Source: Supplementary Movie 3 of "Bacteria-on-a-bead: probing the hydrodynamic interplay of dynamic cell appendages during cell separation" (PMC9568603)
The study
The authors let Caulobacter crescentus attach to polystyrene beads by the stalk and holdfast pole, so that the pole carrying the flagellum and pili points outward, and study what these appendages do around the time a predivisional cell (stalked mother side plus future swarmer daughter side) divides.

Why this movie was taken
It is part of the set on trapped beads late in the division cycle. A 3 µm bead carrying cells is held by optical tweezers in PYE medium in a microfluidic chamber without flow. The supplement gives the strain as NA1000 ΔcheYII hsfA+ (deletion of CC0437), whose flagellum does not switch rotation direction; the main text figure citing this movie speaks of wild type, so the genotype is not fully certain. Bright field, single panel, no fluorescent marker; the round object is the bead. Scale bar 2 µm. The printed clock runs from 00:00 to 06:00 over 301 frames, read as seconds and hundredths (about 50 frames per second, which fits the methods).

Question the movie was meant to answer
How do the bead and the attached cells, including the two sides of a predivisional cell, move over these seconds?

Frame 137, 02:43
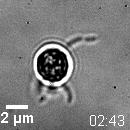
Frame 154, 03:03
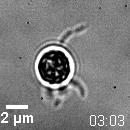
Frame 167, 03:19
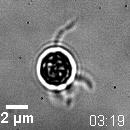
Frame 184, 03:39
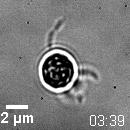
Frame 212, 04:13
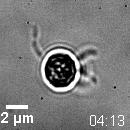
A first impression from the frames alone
The daughter may swivel through several full turns on a still-attached link, as if the rigid wall were already cut and only a fluid tether remained. Seen: the two halves alternate between an arch (both curved toward the bead) and an S (daughter curved away), with the same order repeated about seven times over about 2 s. The mother keeps its curve and both halves are often in focus. The daughter's far end also fades and sharpens with the cycle. Inference: a crescent-shaped cell whose curve flips each cycle is rolling about its long axis, by roughly half a turn or more, under motor counter-torque. If the turns are complete and all in one direction, a covalently continuous septal wall could not survive them. The wall would have to be cut or able to shear by about 02:24, leaving an outer-membrane or similar tether for the last 2 s. Back-and-forth twisting gives similar silhouettes and is not excluded.

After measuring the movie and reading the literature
Daughter cell spins on its last link
In the one cell filmed here, the future swarmer goes through seven regular roll cycles, probably full turns in one direction, before it lets go; the source paper already reports this and explains it by a fluid outer-membrane bridge left after the rigid wall is cut.

Three things the claim needs cannot be tested here. There is no mark on the daughter to prove full turns, no label on wall or membrane, and no paralysed-motor movie. What follows concerns one cell and seven cycles.

The motion is real. When frames are turned so that the mother points one way, she keeps her curve while the daughter swings between an arch and an S. The assembly first turns smoothly at about 96 deg/s, then from about frame 95 in steps averaging 59 deg/s, and stops when the daughter leaves. Eight bead surges, one per arch, give seven intervals of 2.6 to 3.9 Hz.

Is it turning or rocking? A rocking daughter would pass through the same shapes in reverse. Each cycle matched the mean of the others better forward than backward in 7 of 7 cases, by a wide margin (0.72-0.89 against 0.10-0.44), also after contrast was normalised. The mother showed only a small difference. Results against this reading: stiff-stage controls also favoured forward slightly in 6 of 6, the mother is slightly asymmetric too, loop areas were small, and a curvature measure did not follow the cycle. One-way rolling is therefore likely but inferred; a lagged wobble remains possible.

By eye, the alternation recurs in one of three other movies, on glass just before release. The stiff-stage movie showed no clear alternation in sampled frames.

The biology is already in the source paper. The movie description says that the link softens and the daughter rotates about its long axis. Fig 2d plots a rotation stage with steps. Fig 3e weighs over-twisting against a liquid-like bridge and favours the bridge. The text says only outer membrane joins the halves once the peptidoglycan separates. Reviewers discussed it. The first reader's inference repeats the authors'. Neither shows the envelope layers, so the cut wall and the bridge remain unproven, which is why I call the interpretation partly supported.

I had thought the slow rate might be new, since the authors quote 25-35 Hz. It is not: Supplementary Fig 5c plots several cells at roughly 1-5 Hz. Aliasing near 50 Hz cannot be excluded, but would change only the number of turns. The quickening toward release is not significant. Related papers support wall splitting before outer-membrane closure, without rotation. What is left is the remark that the bead surges once per roll, which Fig 2d already plots. I score it low.

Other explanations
(1) Back-and-forth twisting on an elastic link, about 12%. For: similar silhouettes, small loop areas. Against: the daughter's sequence is poorly matched by its reversal in 7 of 7 cycles, also after contrast normalisation, and a retraced synthetic cycle scores 1.00. A wobble with two lagged components could still pass. Needed test, not possible here: an off-axis mark. (2) Whole-cell or bead tilt without relative rotation, about 5%. For: the mother fades too and is slightly time-asymmetric. Against: her forward-reverse gap is small (about 0.02-0.10) against the daughter's (about 0.36-0.62), and her shape holds while the daughter's changes. (3) Real rolling with a rate aliased near 50 Hz, about 10%; affects rate and number of turns only. For: one cell on glass in Supplementary Fig 5c is plotted near 50 Hz. Against: the same panel plots several cells at about 1-5 Hz, so slow rolling is ordinary; images are crisp and the bead surges at the same rate. Exposure time unknown to me. (4) Duplicated frames: none found.

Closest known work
Nearest: PMC9568603 (opened, source). Same movie, same phenomenon, same explanation; slow rotation rates are also plotted. Left as new: only the remark that the bead surges once per roll, and Fig 2d already plots such steps without comment. PMC5607218 (opened, passages): Caulobacter FtsEX; septal wall must be split for outer-membrane constriction; mutants and tomograms, no rotation. PMC12132463 (opened, passages; preprint): Myxococcus outer membrane divides after complete wall fission, with stretched and twisted outer membrane; other species, no flagellar torque. PMC5760450 and PMC7066135: search abstracts only.

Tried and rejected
The idea that the roughly 3 Hz rate is unusually slow: rejected, because Supplementary Fig 5c plots cells at about 1-5 Hz. Quickening toward release: not significant. Ring labelling for bead centre failed in some frames, replaced by template correlation. Peak picking on kink angle failed. Outer-minus-inner curvature too noisy and loop area inconclusive. Pairwise 21 of 21 count replaced by 7 of 7 cycles, as pairs are not independent. A search for the classic Caulobacter inner/outer membrane paper did not return it.

